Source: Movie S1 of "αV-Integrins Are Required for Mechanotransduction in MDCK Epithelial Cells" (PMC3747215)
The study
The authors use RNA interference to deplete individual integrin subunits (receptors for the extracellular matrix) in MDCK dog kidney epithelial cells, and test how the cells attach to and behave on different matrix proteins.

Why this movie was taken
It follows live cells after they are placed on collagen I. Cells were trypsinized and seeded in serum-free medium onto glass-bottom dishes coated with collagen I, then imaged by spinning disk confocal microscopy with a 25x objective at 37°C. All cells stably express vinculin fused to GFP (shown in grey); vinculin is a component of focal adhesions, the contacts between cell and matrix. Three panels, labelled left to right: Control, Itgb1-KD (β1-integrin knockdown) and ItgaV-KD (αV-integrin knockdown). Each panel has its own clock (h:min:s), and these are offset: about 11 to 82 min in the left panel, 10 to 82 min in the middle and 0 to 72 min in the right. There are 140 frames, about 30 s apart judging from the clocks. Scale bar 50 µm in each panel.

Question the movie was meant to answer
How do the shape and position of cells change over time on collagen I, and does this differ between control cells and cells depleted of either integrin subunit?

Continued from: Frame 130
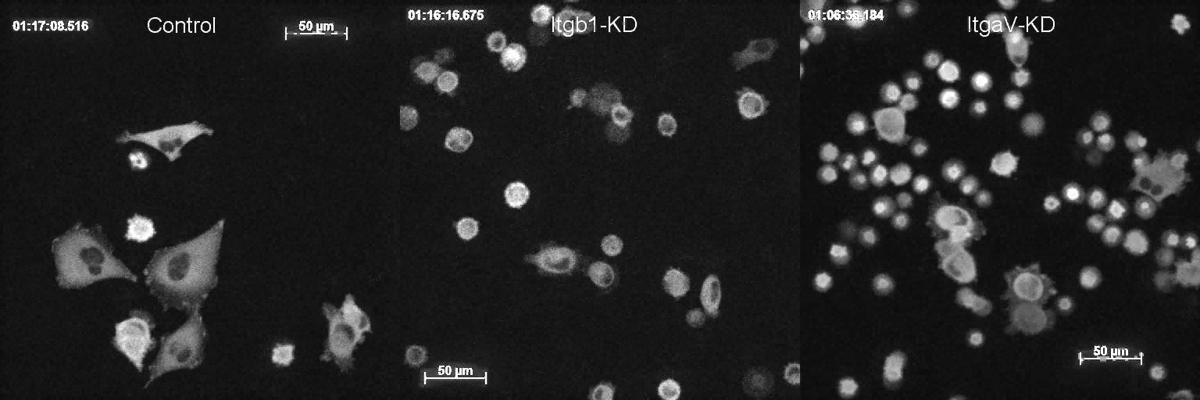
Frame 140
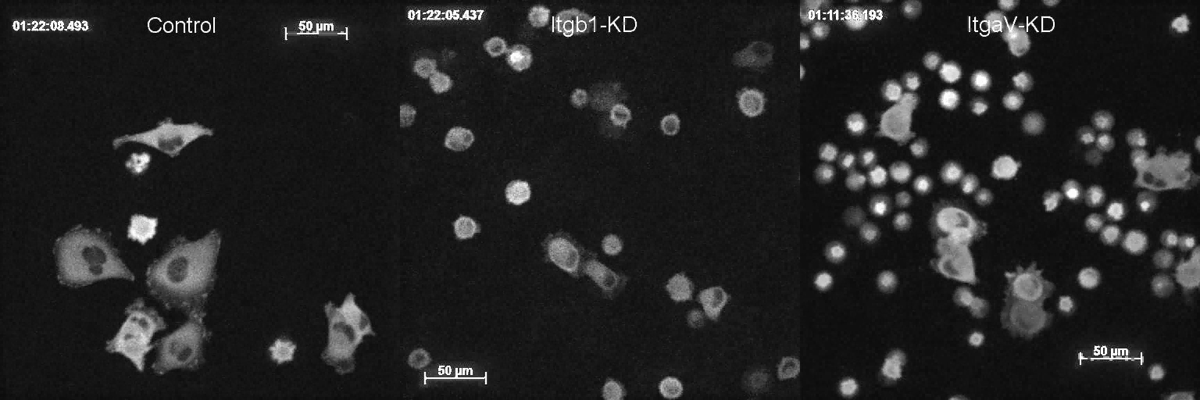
Control cells are still flattening on collagen while trading pointed anchors for broad edges. The compact pair below the left cell, which had a faint skirt, thins into an angular shape with several corners and two nuclear shadows, mostly after 79 min. Its neighbour withdraws its lower tail, and the central cell's long-held upper-right arm blunts into a rounded, small-lobed edge. Probably, contraction released that old anchor as newer adhesions shared the load. The lower-right pair holds its spread shape and gains a little more area.

The central Itgb1-KD cell releases its trailing end between about 78 and 79 min, then pivots into a tilted oval with a fringe at its upper end. The rounder cell beside it becomes elongated and angular, and the lower-right oval becomes triangular by about 80 min. Spreading with reduced β1 is therefore sparse rather than abolished, perhaps supported by residual β1 or other receptors; most cells stay round.

In ItgaV-KD, the upper-left oval extends an upward lobe and one of the central pair becomes angular, so new protrusion continues with reduced αV. Most cells there are still round at 72 min, so this depletion, too, leaves few cells spread.

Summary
After trypsin, MDCK cells must bind collagen, anchor protrusions and let actomyosin pull against those anchors. Control cells already had spikes and small lobes at 11 min. Two flattened by about 20–25 min, then retracted and re-extended around persistent corners; the central cell became Y-shaped by 43 min. Others spread late: the upper cell from about 53 min, the lower-right pair from about 57 min (its footprint doubling to about 1,800 µm²) and a compact lower pair by 82 min. About eight of eleven control cells ended flattened or elongated.

Itgb1-KD cells looked like smooth spheres at first, and some drifted while round, probably passively, before about 32 min. A lower focal plane after 33–35 min revealed a few spread cells; the central one had been dimming in place since about 21 min, so it probably flattened as early as control cells. It kept remodelling, but most cells stayed round to 82 min.

ItgaV-KD cells settled from time zero and many were angular or spiky by 15 min. One flattened by 8–10 min and withdrew by 13 min; one at the right became broad by about 32 min and stayed so. Most were still compact at 72 min, many showing only a small bright core, probably a narrow foot. Vinculin-GFP gave at best tentative adhesion spots, so receptor engagement is inferred from shape.

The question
Partly answered. Control cells went from round and spiky to flat and polarised, largely in place (11, 35, 50 and 82 min). Both depletions left most cells round: near 72 min about half of the control cells were spread, against roughly four of 30 Itgb1-KD cells and eight of 65 ItgaV-KD cells, counted by eye. Reducing either integrin therefore seems to limit spreading without abolishing it, and this movie does not rank the two. β1 is the expected collagen receptor, yet the ItgaV-KD cells, which presumably keep β1, probed the matrix early but seldom spread, so αV may help turn binding into spreading. The study's companion TIRF movies, with only one or a few cells each, agree: an Itgb1-KD cell has streak-like vinculin adhesions, whereas an ItgaV-KD cell has fewer, fainter ones that strengthen over hours, and both are much smaller than control. Few control cells, crowding in ItgaV-KD, offset clocks, different focal planes and unknown residual integrin limit the comparison.

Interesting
1. Control cells commit to spreading at very different times, from about 20 to 80 min. Surface integrin recovery after trypsin, or cell-cycle stage, may set the delay. The spread in timing is clear; the cause is a guess. Live surface-β1 labelling with a cell-cycle reporter could test it.

2. Many ItgaV-KD cells seem to stand on a narrow foot, while a few neighbours, apparently larger and one with two nucleus-like shadows, spread fully. Adhesions may form but fail to mature unless a cell keeps enough αV, or larger cells may simply carry more receptors. I have low to moderate confidence. Side-view stacks with αV levels and suspended-cell volume measured per cell would separate these.

3. One small control cell, compact and spiky at 11 min, becomes a cluster of knobs by about 43 min and is still so at 82 min, while its neighbour eventually spreads. It may be blebbing without anchorage or dying after failed adhesion. Blebbing is likely; death is uncertain. Annexin V or a caspase reporter, and myosin inhibition, could distinguish them.

